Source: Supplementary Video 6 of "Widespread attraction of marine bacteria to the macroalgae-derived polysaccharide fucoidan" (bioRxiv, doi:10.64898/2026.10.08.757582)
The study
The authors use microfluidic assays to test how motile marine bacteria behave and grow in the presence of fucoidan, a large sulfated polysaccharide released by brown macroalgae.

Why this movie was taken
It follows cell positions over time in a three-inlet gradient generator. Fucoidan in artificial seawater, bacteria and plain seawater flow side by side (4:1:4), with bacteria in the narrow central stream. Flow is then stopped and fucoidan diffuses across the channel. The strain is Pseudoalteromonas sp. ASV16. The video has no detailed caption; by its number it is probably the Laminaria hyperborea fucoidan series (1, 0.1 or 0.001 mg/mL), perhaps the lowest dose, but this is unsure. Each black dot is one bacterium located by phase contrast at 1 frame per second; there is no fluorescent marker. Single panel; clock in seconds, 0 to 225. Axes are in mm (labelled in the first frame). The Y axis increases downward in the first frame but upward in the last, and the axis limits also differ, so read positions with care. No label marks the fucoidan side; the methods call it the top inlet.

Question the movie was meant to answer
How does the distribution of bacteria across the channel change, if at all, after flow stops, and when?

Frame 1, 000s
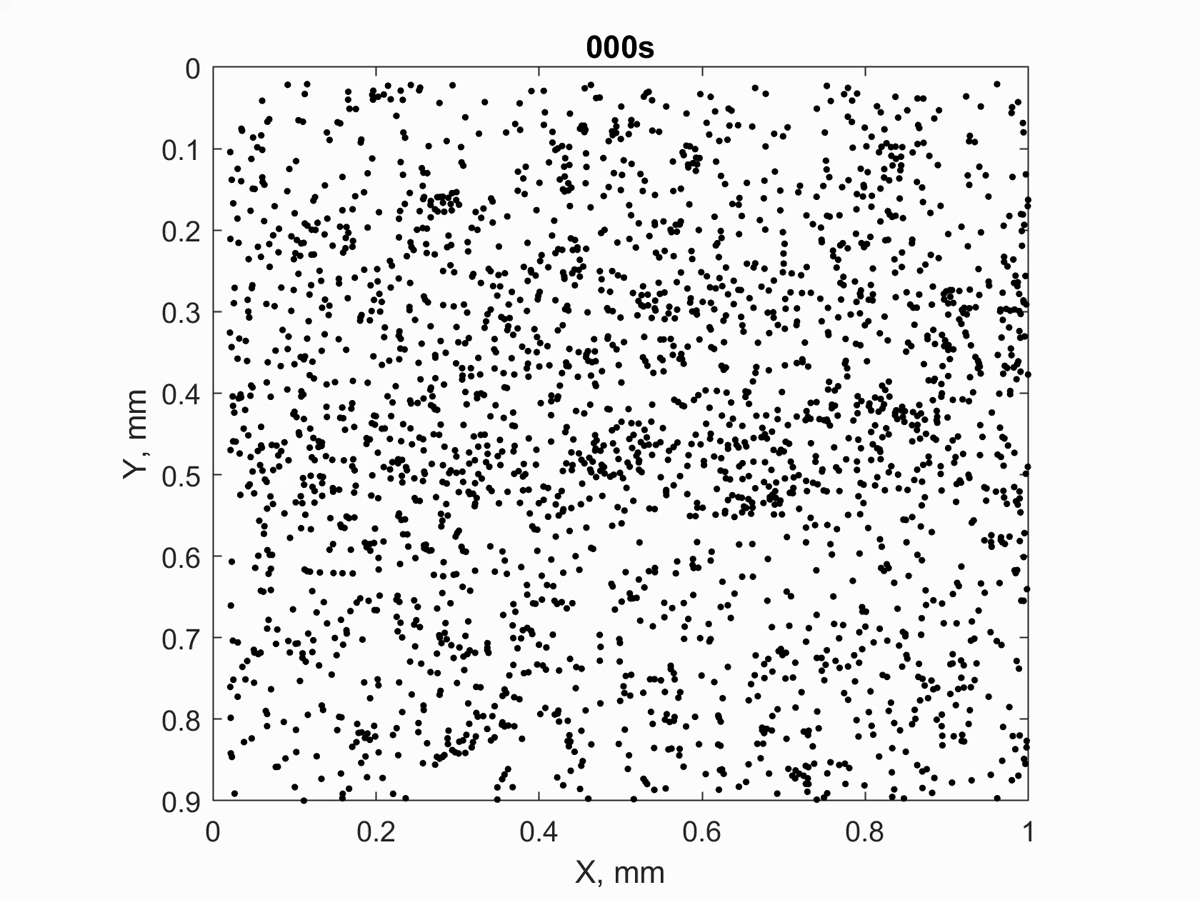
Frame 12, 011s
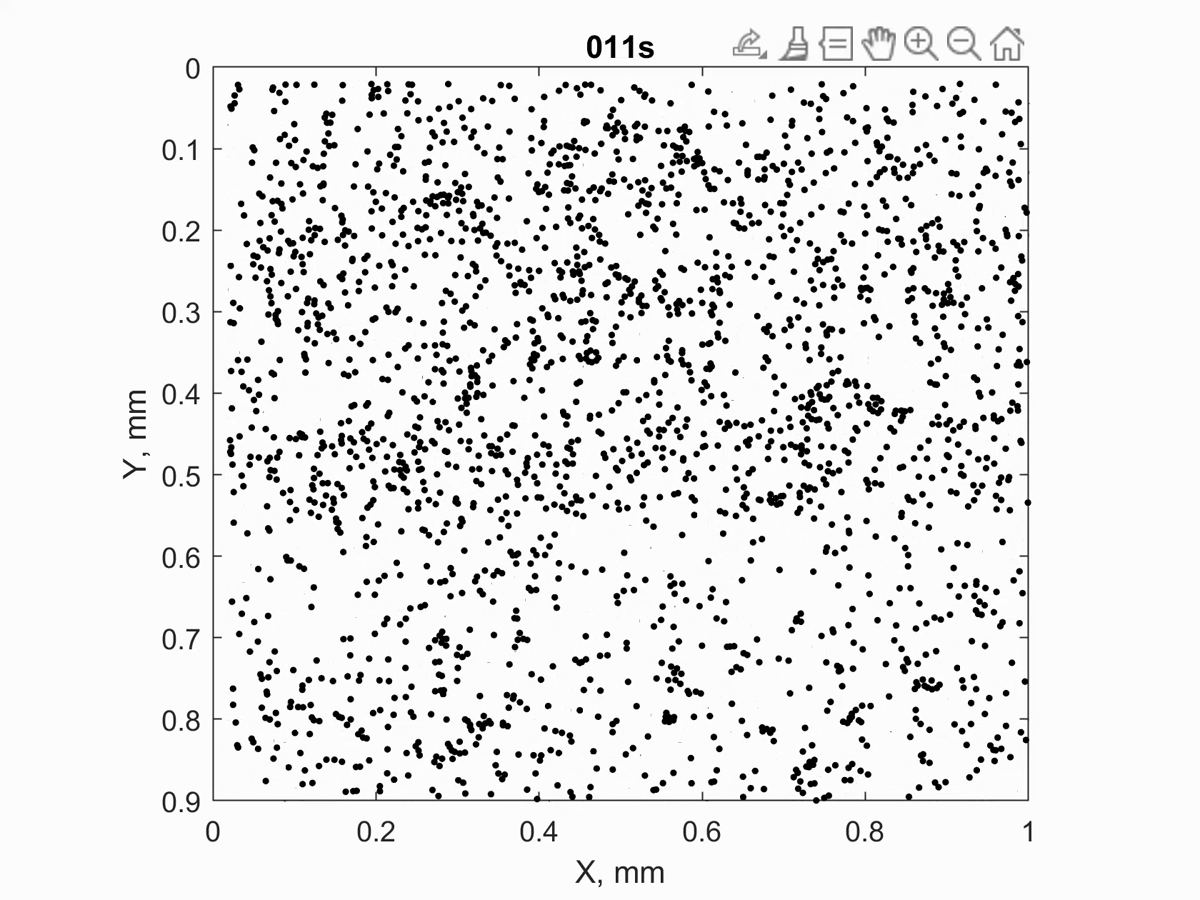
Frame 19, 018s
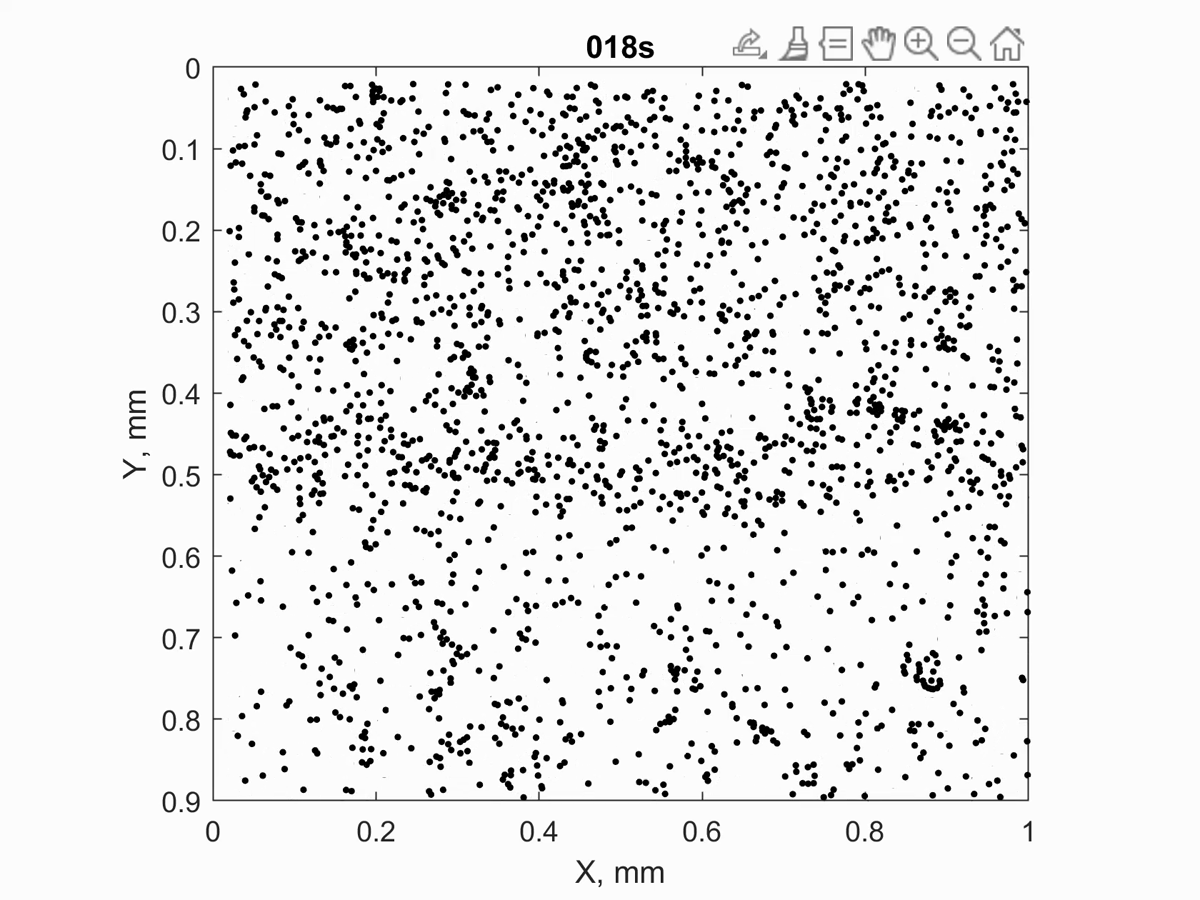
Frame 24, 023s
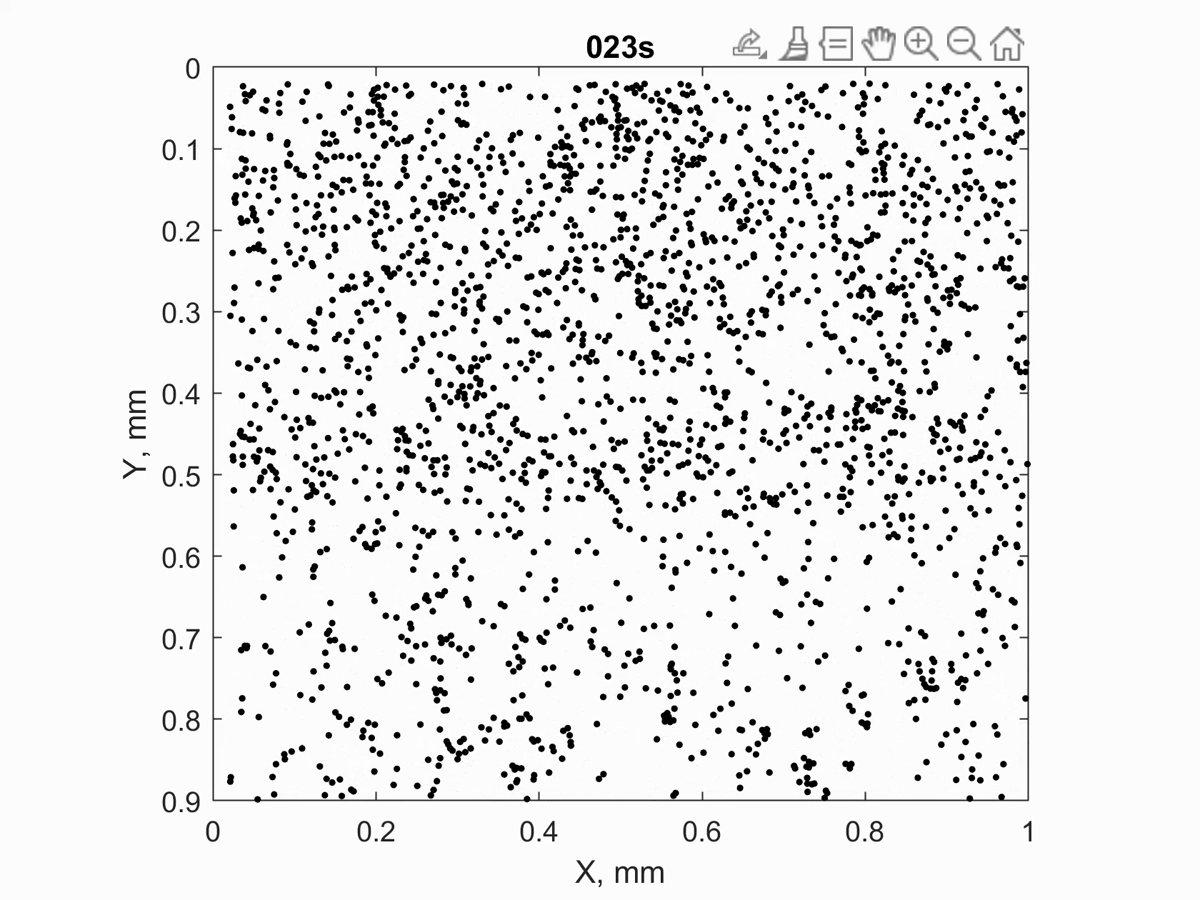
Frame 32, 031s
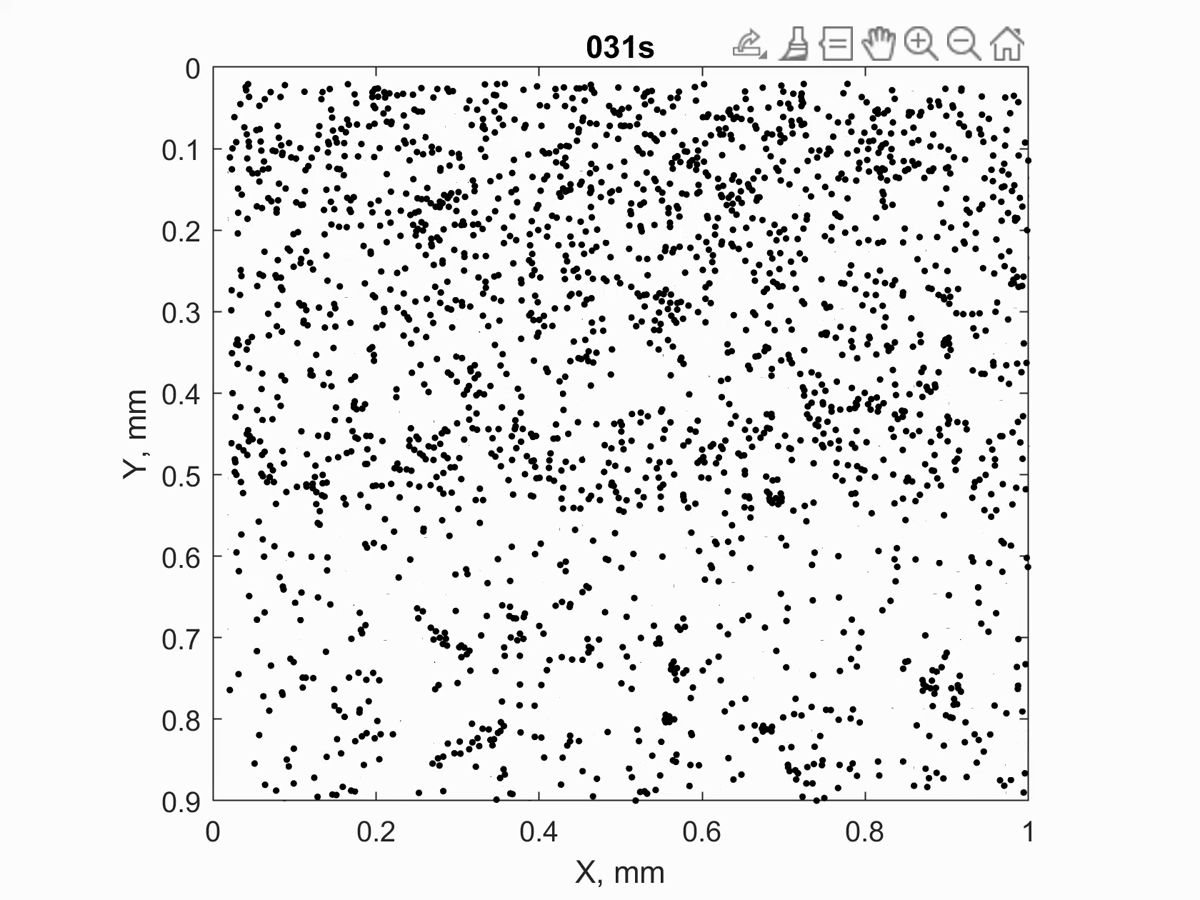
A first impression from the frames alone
Swimmers gather on one side within about 40 s, hold for about a minute, then relax while the presumed polymer gradient should still exist. Seen: cells below 0.15 mm nearly double by about 40 s, stay level until about 100 s, then fall by about a quarter. The low-Y to high-Y ratio rises from about 1.5 to 3.5 and drops to 2.6. Established: a large polymer diffuses too slowly to flatten across a channel about 1 mm wide in minutes, while small solutes can. Inference: the working cue may be a small, fast solute (co-released salt, oligosaccharide, contaminant). Adaptation or cue consumption could also end the response. The fading is more informative than the attraction.

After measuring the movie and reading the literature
Bacteria gather near fucoidan briefly, then disperse
Marine bacteria gather on one side of a channel within about a minute and then start to drift back although the slow seaweed polymer should still be unevenly spread; the paper already reports this, and two of its other movies do not fit the cause it gives.

What is missing comes first: there is no seawater-only, dialysed or inlet-swapped run in this device, so the cause of the fade is untested, and the dose and fucoidan side of Video 6 are unverified.

The observation is real. After flow stops, swimmers leave the high-Y half and gather near the low-Y wall. Cells within 0.15 mm rise from 280 to 483 by 40 s, hold to 100 s and fall to 368 by 205 s; their share goes 0.13, 0.25, 0.27, 0.22. Loss of detected cells, cross-channel drift and the display change at 209 s do not produce it. The fade is partial: beta is still 0.44 when the movie ends.

It is also the paper's own result. The text calls the response short-lived and says loss of the polymer gradient, imaged with labelled fucoidan, cannot explain the fade. Rise and fall occurs in 3 of 3 other attraction movies (1, 4, 5), and mirrored in Video 2.

The reader's small, fast cue was considered by the authors. Material above 5 kDa attracts this strain; material below 5 kDa has no significant effect; counter-ions were argued out. Those were hour-long endpoint tests on Fucus fucoidan, not kinetics on Laminaria fucoidan, so they weigh against the cue without excluding it.

What the movies add is a problem for the published threshold of 0.005 mg/mL per um, in 2 of 2 Laminaria attraction movies. At 0.1 mg/mL the gradient should never reach it (scaling, inference), yet Video 5 reaches beta 0.95. At 1 mg/mL, Video 4 stays near 0.98 to about 200 s and half-decays at 364 s. Against this, the Fucus movie (Video 1) fits the threshold, and the Laminaria gradient was not measured. A drift-diffusion model fits Videos 4 and 5 jointly better with a small-solute diffusivity (rms 0.166 against 0.250), but only Video 4 clearly prefers it alone; Video 5 does not discriminate, Video 1 slightly prefers the polymer, Video 6 is uninformative, and fits are poor. Video 5 rebounds from 0.17 to 0.57 between 180 and 320 s; along-channel drift changes sign around then, so other cells entering the view could contribute.

Video 6 is weak evidence. By elimination it should be 0.001 mg/mL Laminaria, but Fig S7E,F shows repulsion there; its curve and length match no S7 panel.

Nearest paper opened: PMC10365836, the same assay with serine, where gathering fades as the gradient really dissipates.

Verdict: confirmed, already in the source paper, low interest. The threshold merits a recheck with dialysed Laminaria fucoidan and a seawater control.

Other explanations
1. Small fast solute (reader's idea), about 25%. AGAINST: in endpoint wells the washed >5 kDa fraction attracts ASV16 (Ic 12.2 AEX, 7 Sigma) and <5 kDa has no significant effect (1 of 4 strains, AS85, responded weakly, Ic 2.3); counter-ions argued out with Milli-Q plus NaCl. These tests used F. vesiculosus over about 1 h. FOR: ten-fold dose changes half-decay 2.3-fold (364 against 156 s, n=1 movie each), near exponential loss of a small solute and far from the 100-fold of a fixed polymer threshold. Drift-diffusion fit to SV4 and SV5 jointly: rms 0.166 at D=1000, 0.250 at D=40. MIXED: SV4 alone 0.099 against 0.153; SV5 alone best at D=150 (0.158), with 40 and 1000 equal (0.182, 0.184); SV1 slightly prefers D=40 (0.083 against 0.103); SV6 does not discriminate D=150-2000 (0.028-0.029; D=40 0.043). So preference for the small solute rests on 1 of 4 movies clearly. Fits are poor and drift speed sits at its upper bound. Synthetic checks (uniform start, one truth each) separate 40 from 1000 but not 40 from 150.
2. Saturation, ratio sensing or adaptation to the polymer, about 40%. FOR: duration depends on dose; SV1 fit. AGAINST: D=40 fits SV4 plus SV5 jointly worst, with a saturating response already in the model; adaptation was not modelled.
3. Absolute steepness threshold (authors), about 15%. FOR: SV1. AGAINST: SV4 and SV5.
4. Device transient unrelated to fucoidan (oxygen, pH or ion mismatch; along-channel drift bringing in other cells), about 15%. FOR: SV2 at a 1000-fold lower dose gives an opposite transient of similar timing (half-decay about 104 s); no seawater control movie. AGAINST: sign and duration differ with dose.
5. Tracking or display artefact, under 5%: fractions and sides control for detection loss.

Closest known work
Nearest opened: PMC10365836: same stop-flow three-stream assay and 200 um beta; cells climb toward serine, then disperse as the gradient dissipates within about 10 min; non-motile cells stay in the central band. Same: rise, fall, static band. Differs: small attractant whose gradient really dissipates.
PMC10700628 (opened): marine isolates including ASV16 are attracted to laminarin and alginate more than to small units. Differs: endpoint wells, no fade kinetics in the passages read.
PMC7055323 (abstract only): pectin chemotaxis through a pectin-binding protein in Sphingomonas.
PMC7960630 (abstract only): chemotaxis with chemokinesis; relevant since fucoidan speeds these cells from 35 to 50 um/s; not tested here.
Left as new after these and the source paper: only the mismatch between the threshold and SV4 and SV5. The fade while the polymer gradient persists is the source paper's own result.

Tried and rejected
Cell loss alone: rejected, the fraction rises and falls too. Axis change at 209 s: accounts only for a small last step. Cross-channel drift: not detected. Static dots: about 0.3 of central-band dots stay within 2 um over 1 s from 40 s on, against about 0.05 on the flanks, so the band is mostly slow cells and the flanks swimmers. Fitting the diffusivity from SV6 alone: fails, D=150 to 2000 fit equally. SV6 as a flipped S7E: rejected on visible density and curve shape. Limits: SV1 and SV2 contain blended frames near 50-80 s that spike beta. I did not remove them, so their peaks (0.59, -0.49), half-decay times and the SV1 fit are approximate.

